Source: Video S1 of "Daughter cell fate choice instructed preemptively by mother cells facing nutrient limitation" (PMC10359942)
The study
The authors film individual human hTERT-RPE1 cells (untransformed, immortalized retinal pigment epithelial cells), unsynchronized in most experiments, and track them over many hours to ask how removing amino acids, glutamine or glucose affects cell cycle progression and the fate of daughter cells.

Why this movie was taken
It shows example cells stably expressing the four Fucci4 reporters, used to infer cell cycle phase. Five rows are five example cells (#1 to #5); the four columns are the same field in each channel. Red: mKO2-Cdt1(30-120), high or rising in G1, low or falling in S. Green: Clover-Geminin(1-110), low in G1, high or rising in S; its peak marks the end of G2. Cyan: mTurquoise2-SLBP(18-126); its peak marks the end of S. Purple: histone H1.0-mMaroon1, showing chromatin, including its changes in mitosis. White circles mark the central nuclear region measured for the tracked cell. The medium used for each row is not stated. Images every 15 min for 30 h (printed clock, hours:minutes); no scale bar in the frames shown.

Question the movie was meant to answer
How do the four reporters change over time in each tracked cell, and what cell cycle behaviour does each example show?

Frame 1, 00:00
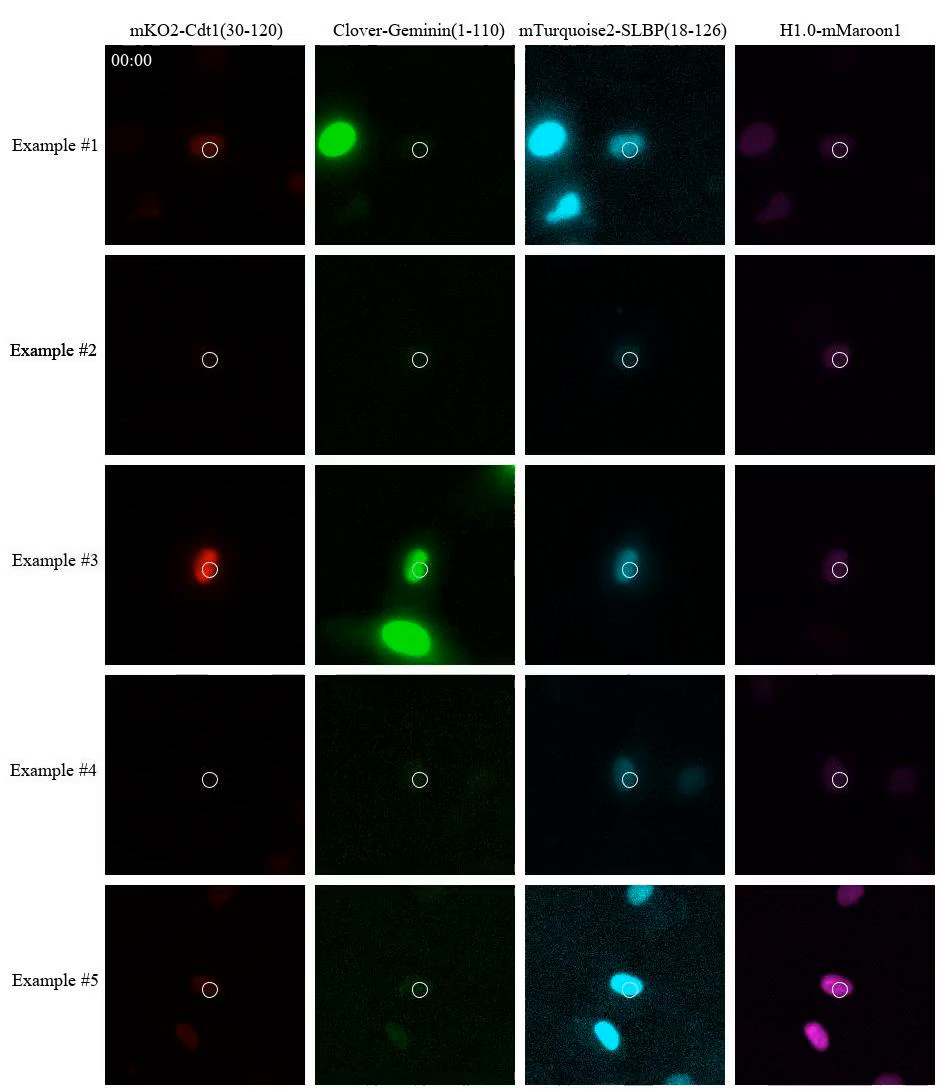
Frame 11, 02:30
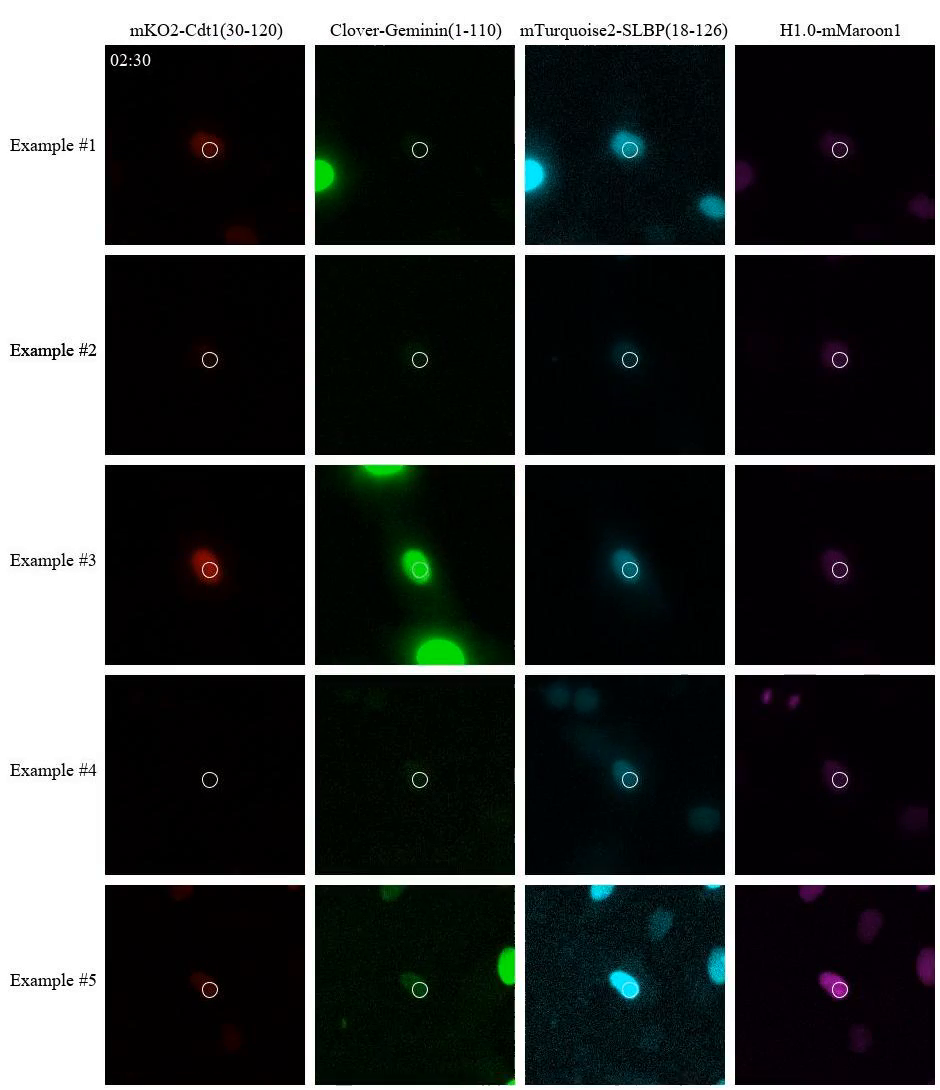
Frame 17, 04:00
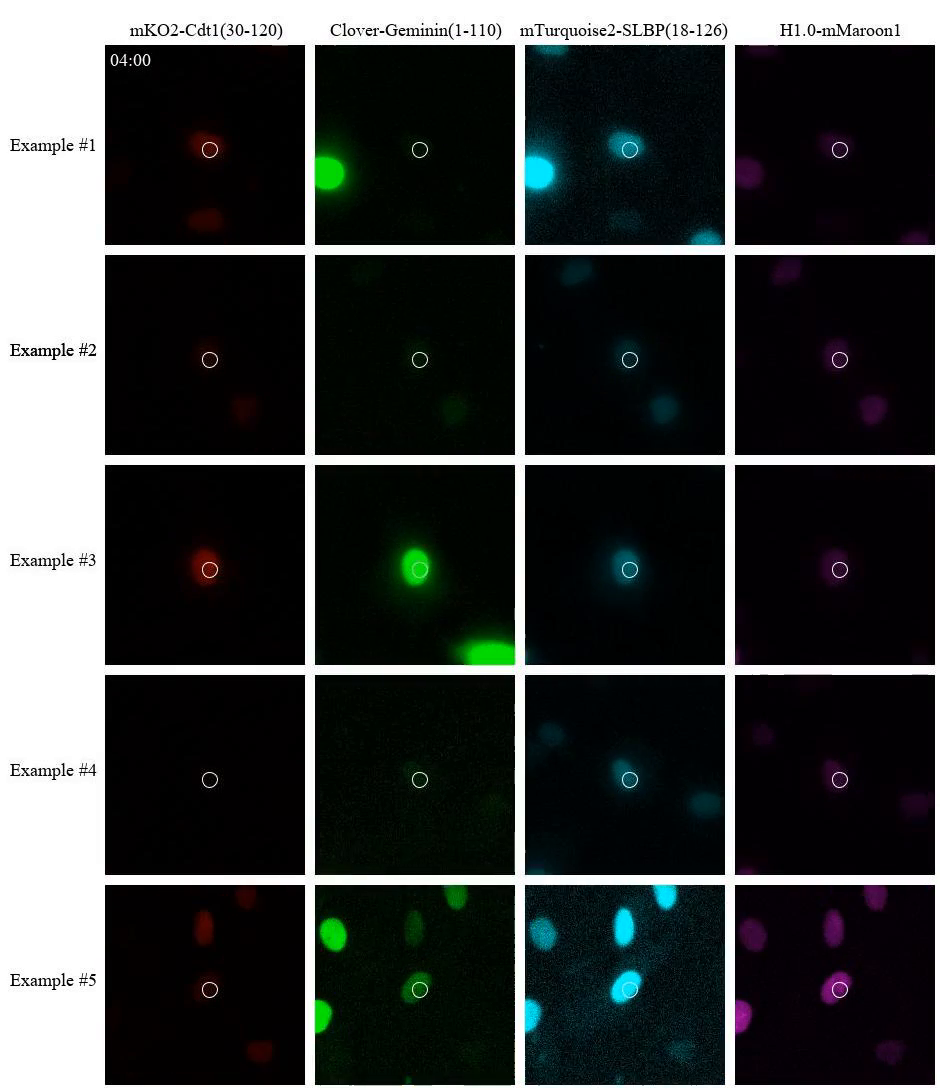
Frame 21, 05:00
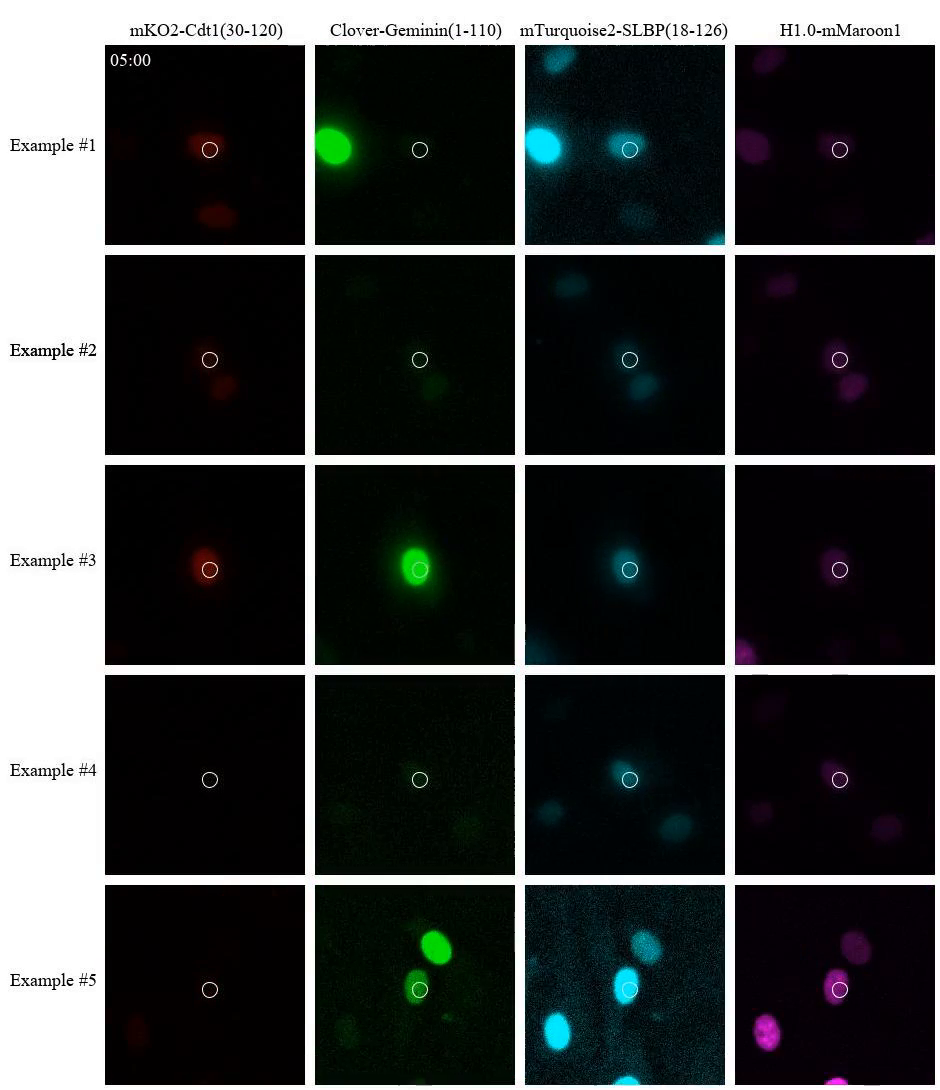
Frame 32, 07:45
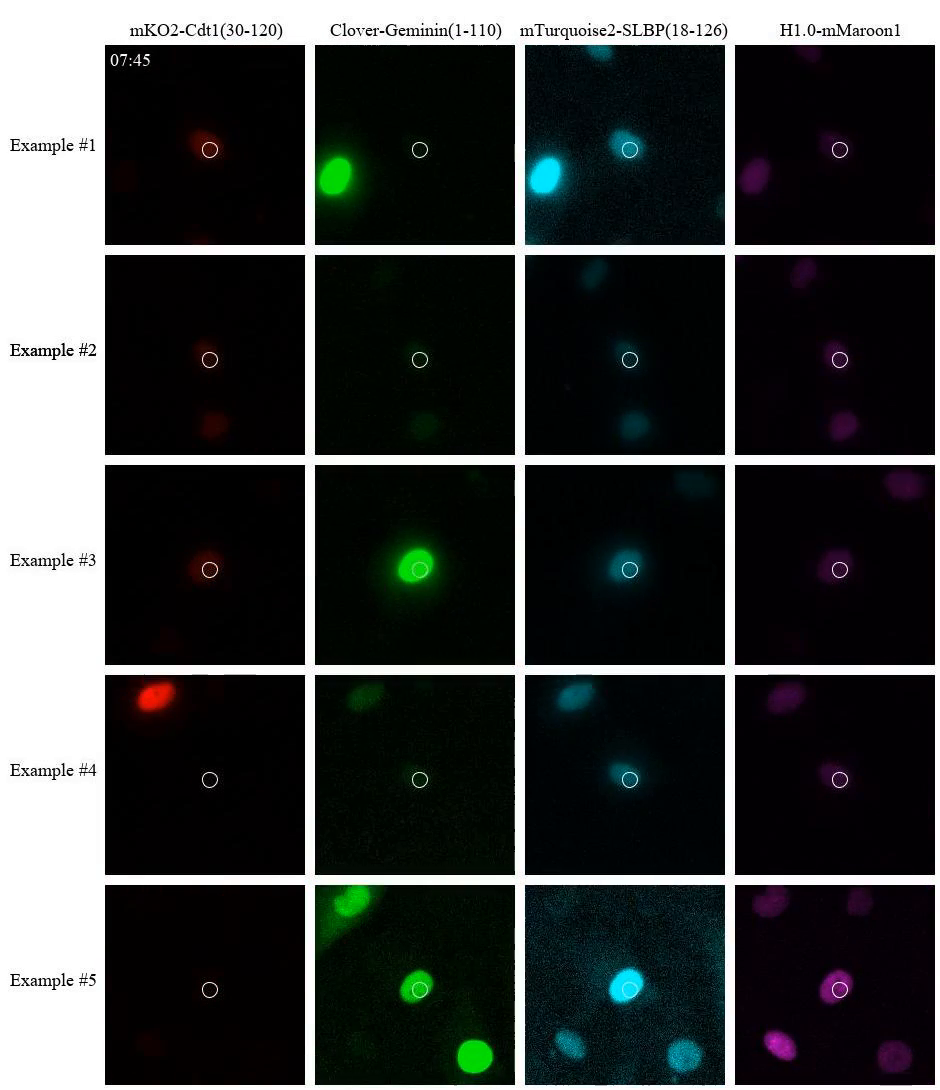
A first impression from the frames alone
Cdt1 is cleared over about half a day while Geminin is already high. Frames: #3 starts with Cdt1, Geminin and SLBP together. Its Cdt1 sinks gradually and reaches background only around 12-13 h, with Geminin at or near the display maximum from about 02:30. #5 and its daughter each clear a similar reporter within about three hours of its peak. Known: this fragment is degraded through SCF-Skp2 after S onset, so its decline should be steep once S starts. Inference: APC/C-Cdh1 inactivation and Cdt1 destruction are uncoupled here. Cyclin A-CDK2 or Skp2 activity may be enough to keep Geminin stable but too weak for prompt Cdt1 turnover. Slow clearance could then be an early sign of the later failure to finish the cycle. Dilution, photobleaching or stopped synthesis could contribute.

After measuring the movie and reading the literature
Slow Cdt1 marker loss in one stalled cell
In one cell that the authors label as arrested in S phase, the G1 marker took about 12 hours to fade instead of about 2.5, but that cell also began with four to five times more marker on the display, and its 'already full' green marker was a clipped display that probably hid a continuing rise.

The deciding test could not be run: clearance rate against starting level and fate in many starved S-phase cells, from raw images with a CDK2 or Skp2 readout. What follows rests on one slow decline among five recorded.

The Cdt1(30-120) fragment is normally destroyed through SCF-Skp2 around S-phase entry, while Geminin(1-110) accumulates once APC/C-Cdh1 is off. The first reader saw cell #3 lose Cdt1 over half a day with Geminin apparently already maximal, and proposed that the two are uncoupled.

The slow loss is real. Nuclear Cdt1 in #3 reaches half at about 5 h and 5% at about 12 h. Both declines in normal cell #5 take 2.5-2.75 h from peak to 10%, and both in the Video S2 cell about 2 h. Strong bleaching is unlikely, since Cdt1 rises for 30 h in #1 and #2. A 1.3-fold larger nucleus cannot explain a tenfold fall in integrated signal. Recording starts after the decline has begun.

The Geminin half misleads. Nuclear green is at the display ceiling from 02:30, but that is clipping. The unclipped halo rises about fourfold until 8 h, against less than twofold in cyan. The halo is indirect: the edge measure only doubles, and it drifts up until about 22 h. An early plateau is unsupported; the exact time course is unknown.

Amount matters. On the display #3 starts with four to five times the reporter of #5, and both reporters share one IRES transcript, so it is probably a high expressor. Its absolute loss is similar to that of #5. Against pure overload, its flux falls with time, and at matched level it is still 1.3-1.7 times slower by integrated signal and 2-2.5 times slower by concentration. Unknown display gain could create or hide that gap, so reduced turnover is possible but not shown.

The paper calls #3 an S-phase arrest. All control and glucose-starved cells divided, so #3 probably lacked amino acids or glutamine; that is inference. Whether slow clearance predicts failure cannot be tested with one cell. In the paper's different failed S phases, most Cdt1 traces fall steeply, though a few are slower.

The paper plots Cdt1 declines for other cells, not for this one. The nearest other paper opened traps FUCCI cells in S/G2 by methionine depletion, without decay kinetics. The degron's Skp2 dependence and imprecise boundaries are known. What is left as new is one slow trace whose cause is untested.

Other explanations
1. APC/C-Cdh1 off but Skp2/cyclin A-CDK2 activity low (first reader), about 20%. For: fractional loss 0.12-0.21/h over 0-4 h against 0.8-1.2/h in #5; the residual gap at matched level; Cdt1 half-loss falls when the Geminin halo is about 55-65% risen against about 35% in #5 (rough, different measures). Against: the evidence for an early Geminin plateau is clipping; no activity readout exists.
2. General slow turnover or a reporter whose loss reflects reduced synthesis plus slow decay in a starved cell, about 20%. For: SLBP also declines slowly (about 100 to 57 over 30 h). Not separable without a chase.
3. Slow clearance as an early sign that predicts failure, about 5%. One cell cannot show prediction. Against: in the paper's failed S phases (glucose-free, p21 degraded) most Cdt1 traces fall steeply, about 4 h in Fig. 6C; a few in Fig. S8 fall more slowly. That arrest has a different cause.
4. Bleaching, dilution, focus or tracking alone, about 5%: Cdt1 rises in 2 of 2 G1-arrested cells, and the other channels of #3 do not fall with it.

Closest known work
Nearest for the arrest: PMC10359942 (source, opened): labels this cell an S-phase arrest; its clearance rate is not given.
Nearest elsewhere: PMC4226717 (opened in passages): methionine depletion traps FUCCI HeLa/MCF-7 cells in S/G2, scoring red, yellow and green cells with the same mKO2-Cdt1(30/120); endpoint fractions, no decay kinetics.
PMC10958192 (opened in passages): this Cdt1 fragment is an SCF-Skp2 substrate and Geminin(1-110) an APC/C-Cdh1 substrate; the pair highlights the G1-to-S transition. No starvation.
PMC11564245 (opened in passages): earlier Cdt1(30-120) reporters mark G1/S and S/G2 less precisely than the PIP degron.
PMC11219882 (opened in passages): the different Cdt1(1-17) degron is lost in under 30 min at S onset.
PMC5512176 (opened): Fucci4 commentary; Cdt1 vanishes on S entry.
PMC8630071 (abstract opening only): DNA damage lowers SKP2 through NUCKS1; a lead for rival 1.
Left as new: only a single-cell 12 h clearance trace, with no established cause.

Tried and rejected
Neighbour tracking for more clearance events: none captured, because fields follow the tracked cell. Nuclear green as a Geminin measure: clipped. Strict zero-order loss: flux falls over time and an exponential fits slightly better over 2-8 h. Single exponential over the whole decline: fractional rate rises from 0.12 to 0.66/h (the last value depends on the baseline). Absolute comparison between rows: provisional, display scaling unknown. Literature searches gave no report of delayed Cdt1(30-120) loss under nutrient stress; they cover titles and abstracts only.

